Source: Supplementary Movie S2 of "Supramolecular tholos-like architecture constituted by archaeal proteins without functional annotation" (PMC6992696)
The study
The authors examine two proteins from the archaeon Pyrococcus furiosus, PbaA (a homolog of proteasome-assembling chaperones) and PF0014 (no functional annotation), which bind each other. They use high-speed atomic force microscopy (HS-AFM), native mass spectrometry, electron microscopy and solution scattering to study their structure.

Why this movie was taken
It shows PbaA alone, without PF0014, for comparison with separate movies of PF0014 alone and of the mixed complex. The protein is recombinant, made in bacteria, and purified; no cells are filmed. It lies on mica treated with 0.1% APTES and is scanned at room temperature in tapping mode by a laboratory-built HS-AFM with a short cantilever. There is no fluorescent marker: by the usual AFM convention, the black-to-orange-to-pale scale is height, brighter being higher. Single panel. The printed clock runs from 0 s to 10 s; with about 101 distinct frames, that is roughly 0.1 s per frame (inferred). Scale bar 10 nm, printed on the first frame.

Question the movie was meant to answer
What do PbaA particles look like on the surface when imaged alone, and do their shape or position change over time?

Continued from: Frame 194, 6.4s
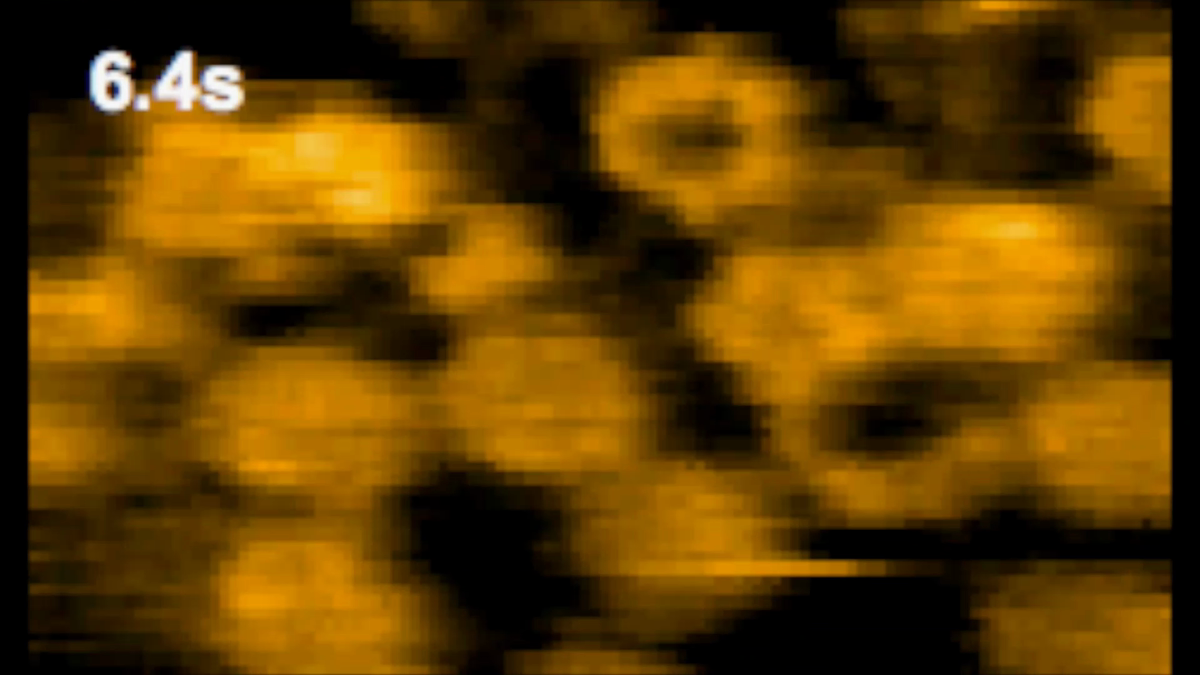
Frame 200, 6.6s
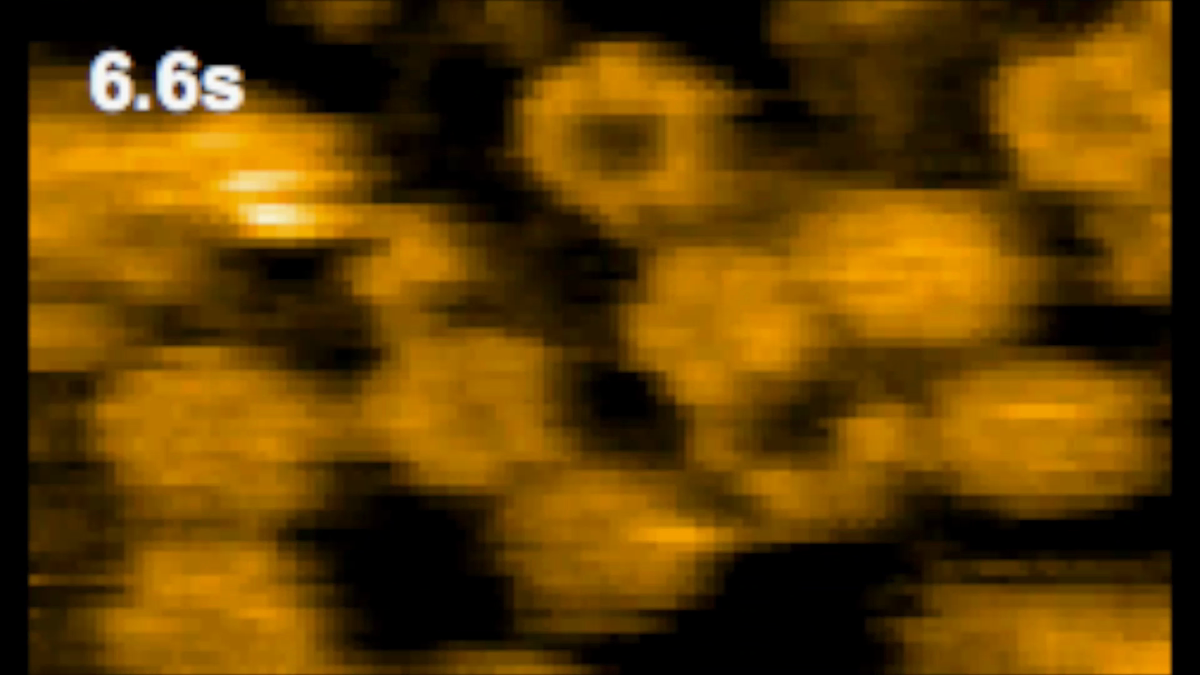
PbaA's loose upper-middle cluster becomes tall again, so the slump at 6.4 s was a brief fluctuation, not the end of its raised state. A sharp summit is back by 6.5 s and appears as two high spots on neighbouring scan lines at 6.6 s, close to the cluster's lower edge. A loosely held piece that rocks or shifts under the tip would explain this better than repeated arrival and loss of protein, though stepwise tip tracking could also split one peak.

At the right-hand loose site, the low centre narrows and becomes shallower while a separate knob appears on the rim's right side. This fits a flexible, incomplete assembly, or neighbours shifting around a gap.

The flat ring keeps its full rim and pore as shared leftward drift of about 4–5 nm continues. Drift brings in another PbaA particle at the upper right with a weak central dip, probably a second ring. The fully visible dome below it still shows no pore.

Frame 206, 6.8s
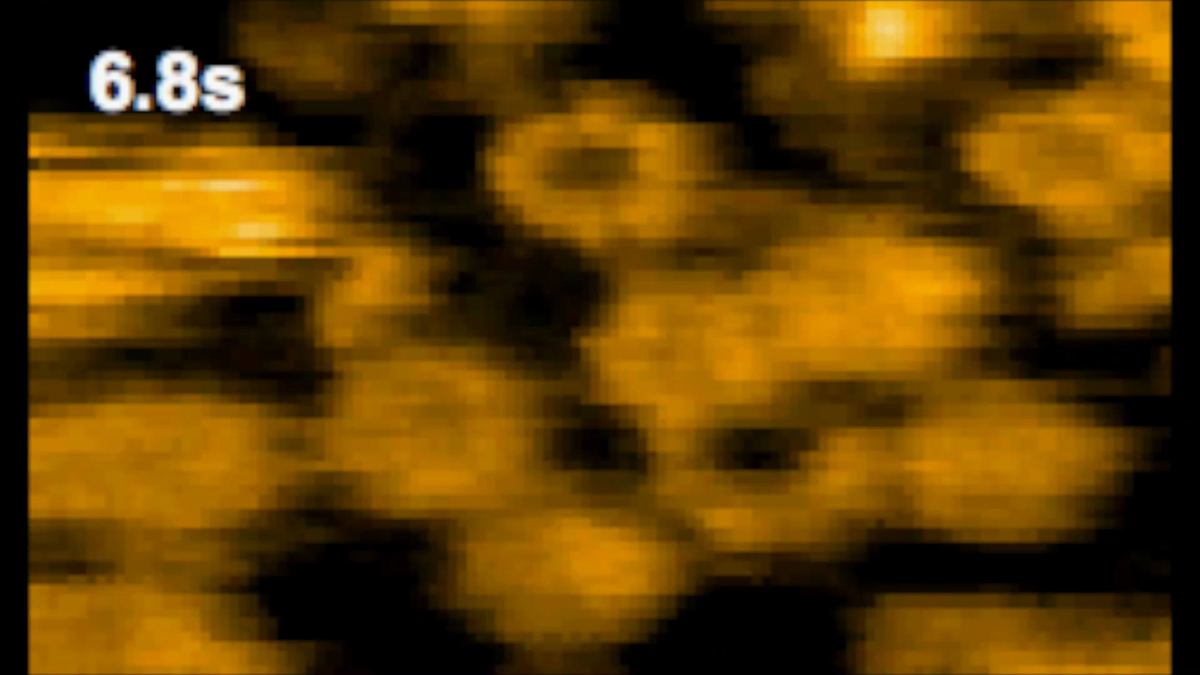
PbaA's loose upper-middle cluster keeps fluctuating: its two high spots become one very tall summit at 6.7 s, then by 6.8 s this drops and breaks into scan-line streaks reaching the left edge. Such changes from scan to scan fit a weakly held piece rocking or sliding under the tip, although poor tracking over a steep, tall object could add to the streaks.

The well-held assemblies differ. The flat ring keeps a closed rim and pore, and its upper-right neighbour shows a clear central dip at 6.7 s, strengthening its reading as a second ring. At the right-hand loose site, the separate knob blends back into a curved rim and the low centre deepens, so the narrowing at 6.6 s was temporary; an incomplete ring or a gap between neighbours remains possible.

A second tall particle appears at the upper border, but the shared movement of about 2.5 nm, first mainly leftward and then downward, may simply have brought it into view.

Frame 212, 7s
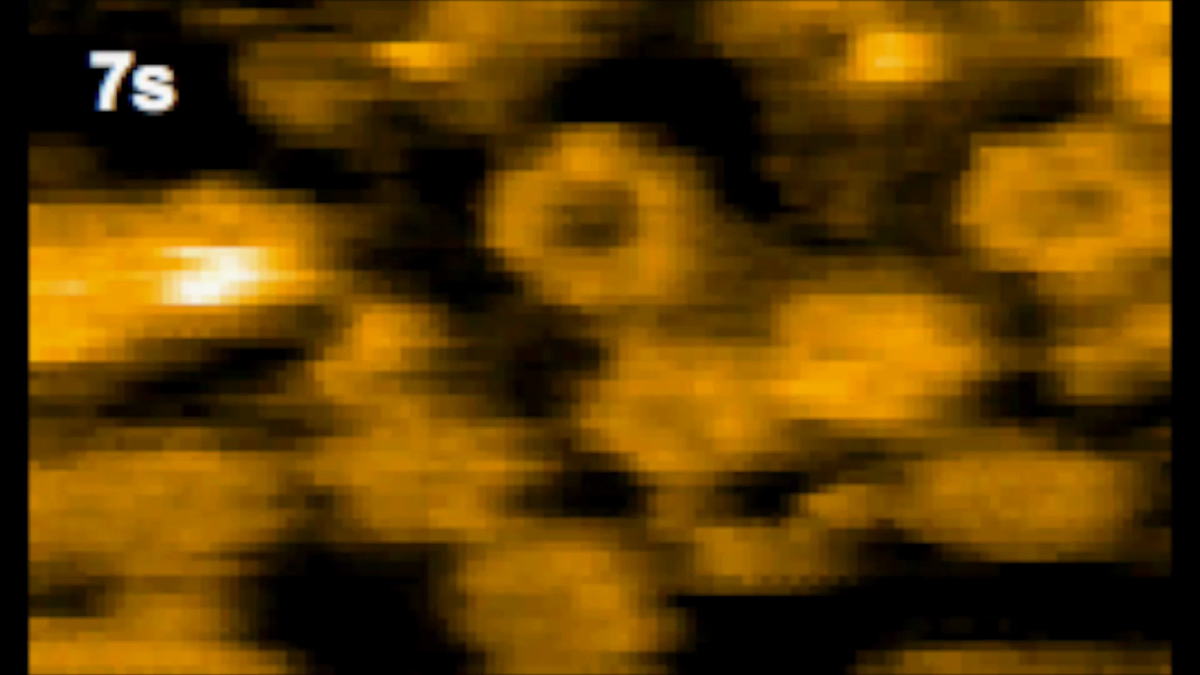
PbaA's loose upper-middle cluster, now at the left edge, rises again. The streaks of 6.8 s give way to a single tall summit at 6.9 s, which persists at 7 s with a changed outline. The tall piece therefore survived the streaky scan and was not lost, as expected if it stays tethered while rocking under the tip, although poor tip tracking could also explain the streaks.

The flat ring keeps its closed rim and pore. Its right-hand neighbour shows a clear pore inside a nearly complete rim at 6.9 s, and still has a fainter dip at 7 s, making it a convincing second ring.

At the right-hand loose site, a curved rim and deep low centre are clearest at 6.9 s. By 7 s the rim is lower and partly broken, perhaps through flexing of an incomplete ring, but the neighbouring dome also looks flattened, so drift during the scan may contribute. Shared downward drift of about 3 nm leaves the arrangement intact.

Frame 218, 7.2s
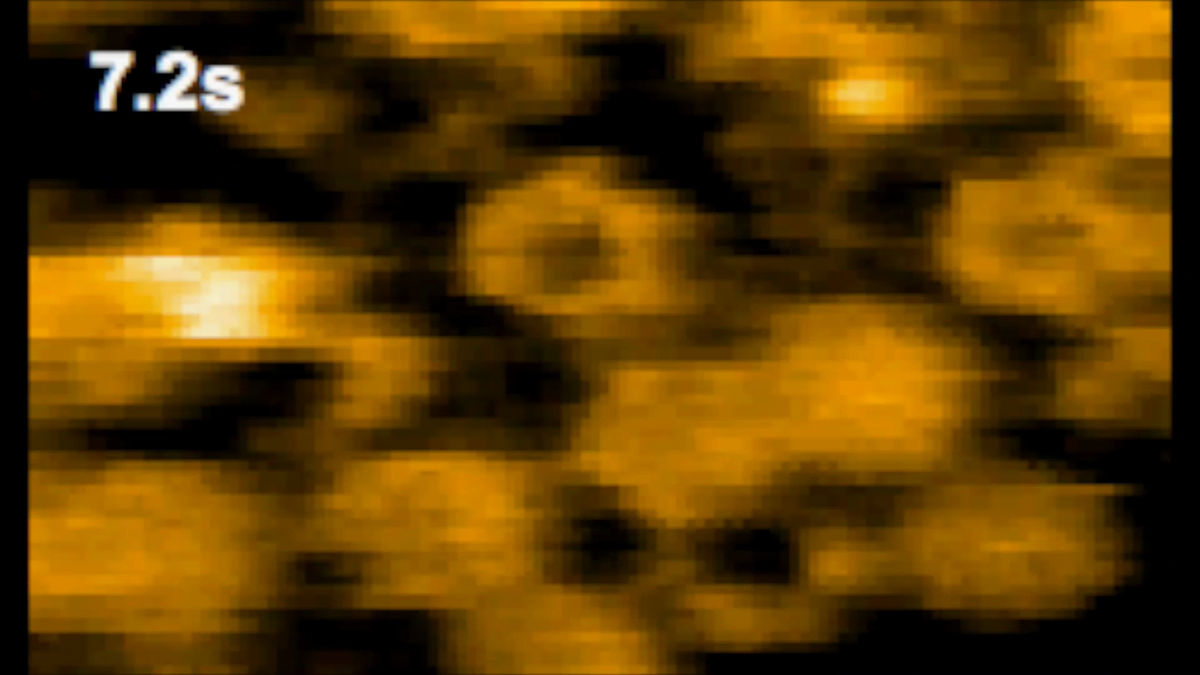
PbaA's well-held assemblies keep their form while the whole field moves about 2 nm more. The dome beside the right-hand loose site, flattened at 7 s, is round again by 7.1 s, so its flattening lasted only a single scan and was probably distortion from movement during that scan. The broken rim at 7 s is therefore weak evidence for flexing. That site still has a deep low centre at 7.2 s inside an uneven, incomplete boundary.

The flat ring keeps its pore, and its right-hand neighbour keeps a fainter dip. The central pair shows a shallow dip near its junction at 7.1 s that is gone by 7.2 s, too brief to count as a pore.

The left-edge cluster stays tall, but its summit splits at 7.1 s and broadens by 7.2 s, again fitting a tethered piece rocking under the tip. Raised material near the upper border disappears by 7.2 s, probably displaced or loosely held protein. The compact tall particle farther right persists, suggesting that it is held more firmly.

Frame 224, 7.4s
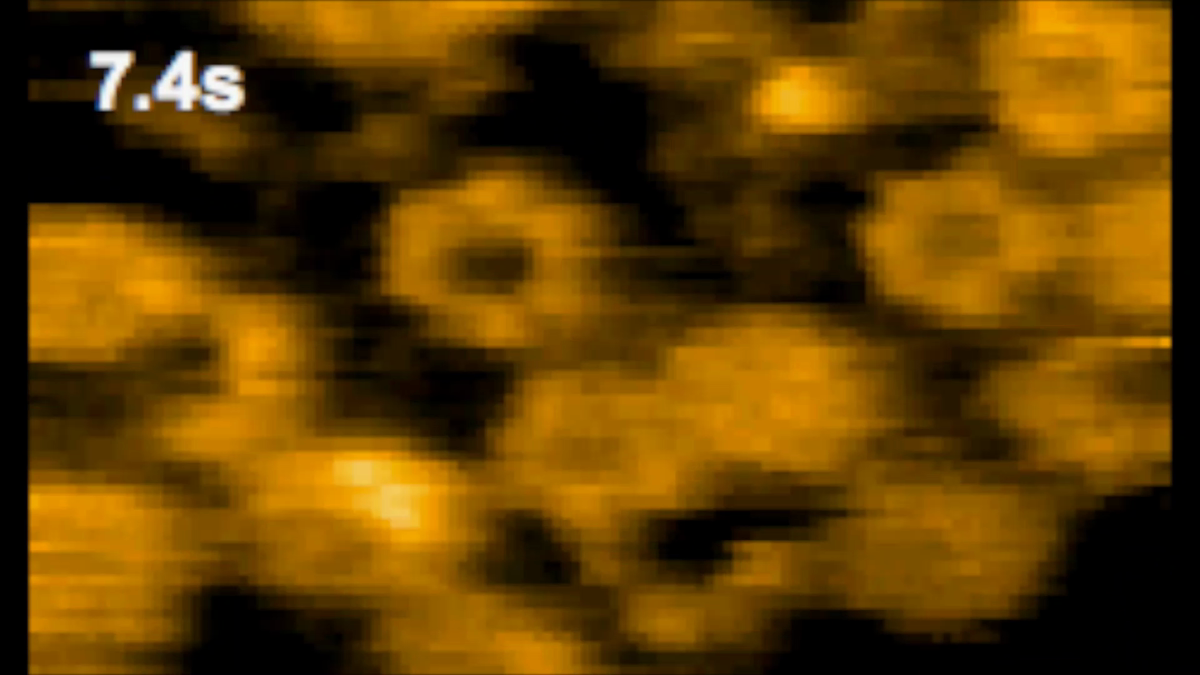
PbaA's left-edge cluster loses its tall piece at 7.3 s and stays low at 7.4 s, leaving a rounded mass and a curved arm around a small gap. By 7.4 s the dome-like particle below and to the right carries two adjoining high spots on its upper rim. The lost piece may have detached and landed there, perhaps moved by the tip. Neither site is tall at 7.3 s, so transfer was not seen, and protein arriving from elsewhere or tilting of the dome is also possible. If it did transfer, the earlier tether was only temporary.

The flat ring and its right-hand neighbour both keep full rims and pores as shared drift carries them 4–5 nm, mainly leftward. This brings in a particle at the upper right with a central dip, probably a third ring. At the right-hand loose site, the low centre becomes a slit opening beside the dome, favouring an incomplete assembly or a gap between neighbours. The compact tall particle persists.

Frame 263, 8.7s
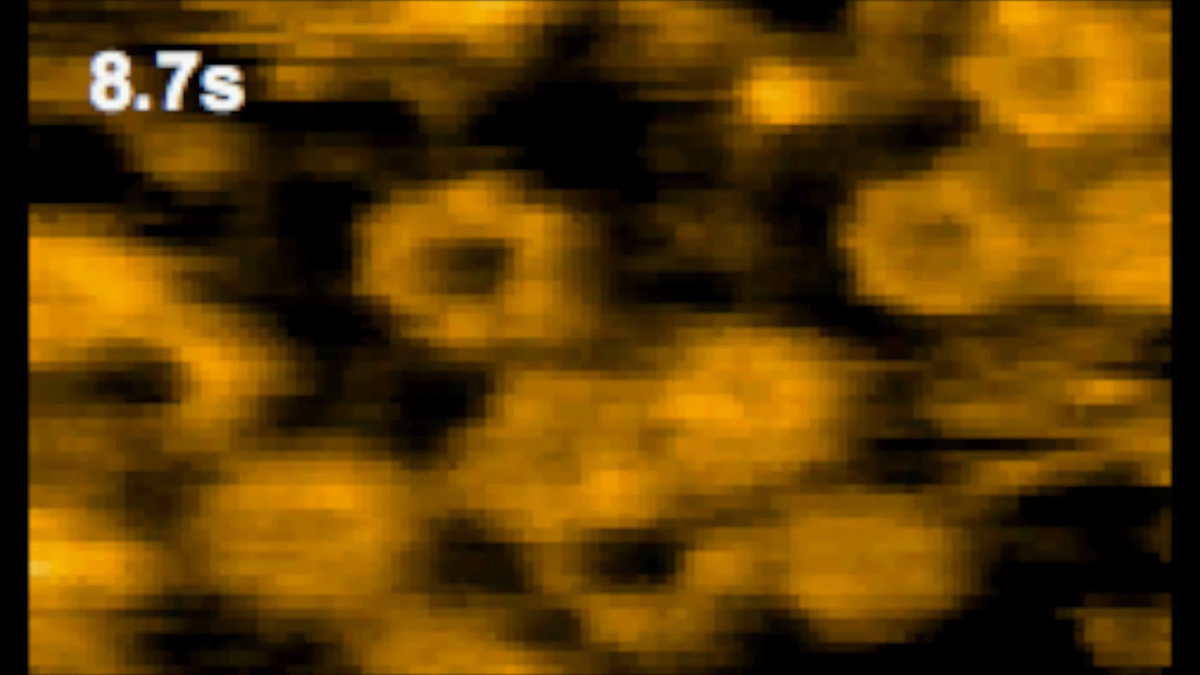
PbaA's loosely held material moves again while the assemblies beneath it survive. The two high spots on the lower-left dome nearly vanish at 7.5 s, return at 7.6 s and become one summit that is tallest at 7.8 s, then sinks from 8 s and is gone by 8.3–8.4 s, leaving a dome of much the same footprint. This favours extra protein resting on an intact assembly over the dome itself tilting. A high spot appears on its left-edge neighbour at 8.3 s, is still there at 8.5 s and is lower by 8.7 s; the piece may have hopped there, perhaps pushed by the tip, but no transfer was seen.

The left-edge cluster's curved arm separates at 7.6 and 8.2 s and rejoins around a low centre from 8.3 s, as expected for loosely associated protein. At the right edge, a particle opens at 7.6 s into a hook around a gap by 7.7 s, keeps changing outline, and is broken into streaks at 8.7 s, making another unstable site.

All three flat rings keep their pores, though those of the two right-hand rings are shallow; the upper-right one is now clearer, confirming the third ring. The shared movement nearly stops after 7.5 s.

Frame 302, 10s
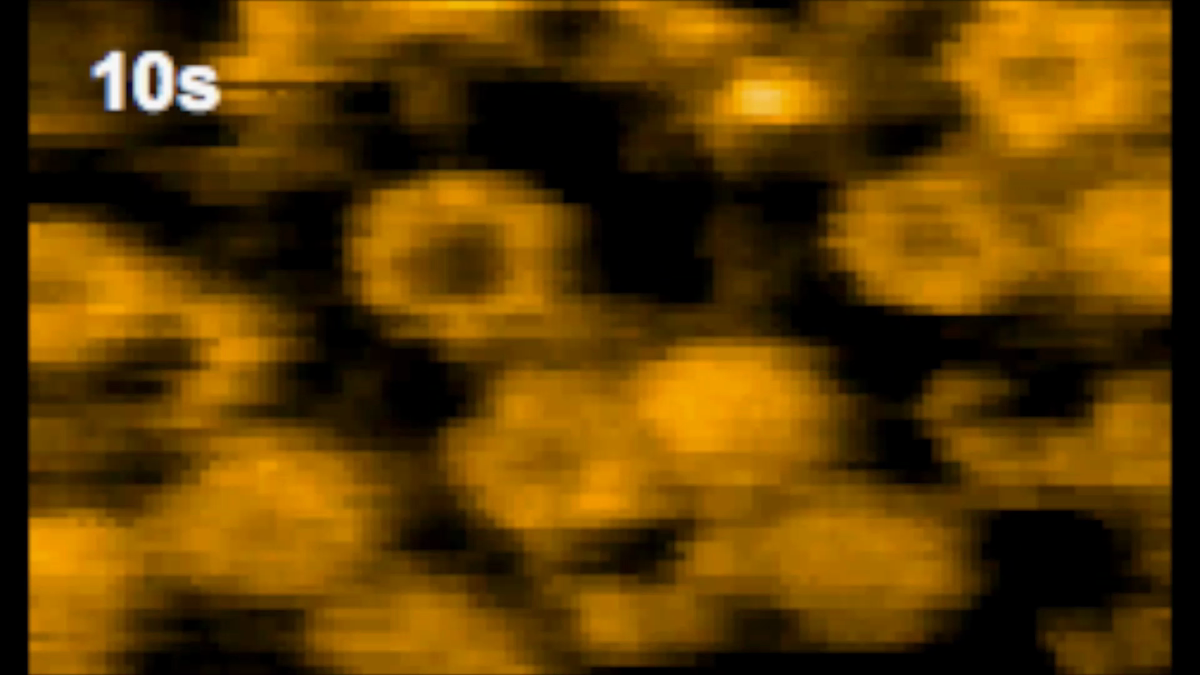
PbaA's closed assemblies reach the end of the movie intact, while loose protein keeps moving among them. The taller member of the touching pair below the first flat ring rises modestly at 9.1–9.3 s and sinks back at 9.4 s. It carries a very tall, elongated ridge in the single scan at 9.5 s and is a dome of similar footprint again by 9.6 s. Extra protein briefly riding on an intact assembly, perhaps dragged by the tip, explains this best; momentary tilting is possible. Its partner shows a weak central dip at several times, including 10 s, so it is probably another ring with a poorly resolved pore.

The right-edge particle re-forms its hook by 8.9 s, fills in at 9.7 s and is an uneven, partly broken hook at 10 s, as expected for an incomplete or loosely held assembly. Short-lived raised patches near the upper left also suggest mobile protein.

The first ring keeps its deep pore, while the second and third keep shallow ones that fade in single scans. Averaged over the scans since 7.5 s, the second and third rings show five lobes, as expected for the pentamer PbaA forms in solution (PMC3605417); the first looks closer to six-lobed, which tip shape or contact with its neighbour might explain. PbaA alone therefore appears as stable rings, with rearrangement confined to loose sites.

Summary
Purified PbaA forms closed, ring-like assemblies about 10.5–11.5 nm across (tip-broadened), probably held to the silanised mica by charge. Earlier work found homopentamers, including in solution (PMC3605417). Subunits cannot be counted in single scans, but averaged scans show five lobes on two rings. One flat ring keeps its rim and pore from 0 to 10 s. The field meanwhile moves about 30 nm, mainly at 4.4–7.5 s, without scrambling neighbours. It moves in abrupt left and down steps with pauses, so the scan window was probably being shifted. A lower-left ring keeps its low centre until it nears the border at about 4.6 s; a second lasting ring is clear by 6.9 s and a third by about 7.7 s. Many other particles look like domes, some with intermittent dips, so they are probably tilted rings or rings whose pores the tip resolves poorly.

Loose protein behaves differently. A ridge leaves one particle by 2.3 s, exposing ordinary-height protein. The upper-middle cluster switches between loops and fragments, carries a tall, fluctuating piece at 5.8–7.2 s, then drops. Raised material appears on other domes at 7.4–8.3 s and for one scan at 9.5 s, leaving similar footprints. These changes probably reflect weakly held protein, perhaps pushed by the tip.

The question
The movie answers the question partly. PbaA alone appears as separate or touching particles, some clearly rings with a central pore and others domes. The first flat ring is visible at 0, 4.5, 6.3, 7 and 10 s, with its pore in every frame; its smaller, off-centre pore at 6.3 s was transient. Closed particles keep their general shape and relative positions, and their common displacement is movement of the scan window or stage, not diffusion. Shape and height do change at loose sites, notably the upper-middle cluster (0, 4.5, 6.3 and 7 s). The movie does not settle the subunit number of every ring, the structure of the domes, or whether surface binding and tip force alter mobility.

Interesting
1. PbaA rings differ lastingly. From 7.5 to 10 s the first ring's centre lies about 60% below its rim on the displayed height scale, against under 20% for its two right-hand neighbours. Averaged scans give those neighbours five lobes and the first ring about six. The rings might present opposite faces, perhaps with C-terminal segments narrowing one opening, or the first might hold an extra subunit. Confidence is moderate for the differences and low for the causes, since tip shape, neighbours or tilt could contribute. Simulated AFM images of both faces, C-terminal truncations and lobe counts on many rings would test this.

2. Some PbaA forms open hooks or arcs, as at the right edge at 10 s and the loose site at 6.3–7 s. These could be incomplete rings, formed during assembly or by surface damage. Confidence is moderate to low, since neighbours can enclose gaps. Imaging at different concentrations and after crosslinking, alongside native mass spectrometry, would help.

3. Tall material sits briefly on intact particles, suggesting weak PbaA–PbaA stacking. Confidence is moderate for extra material, low for specific stacking. Varying tapping force and salt, and measuring height steps, could separate stacking from tilting or tip-driven debris.

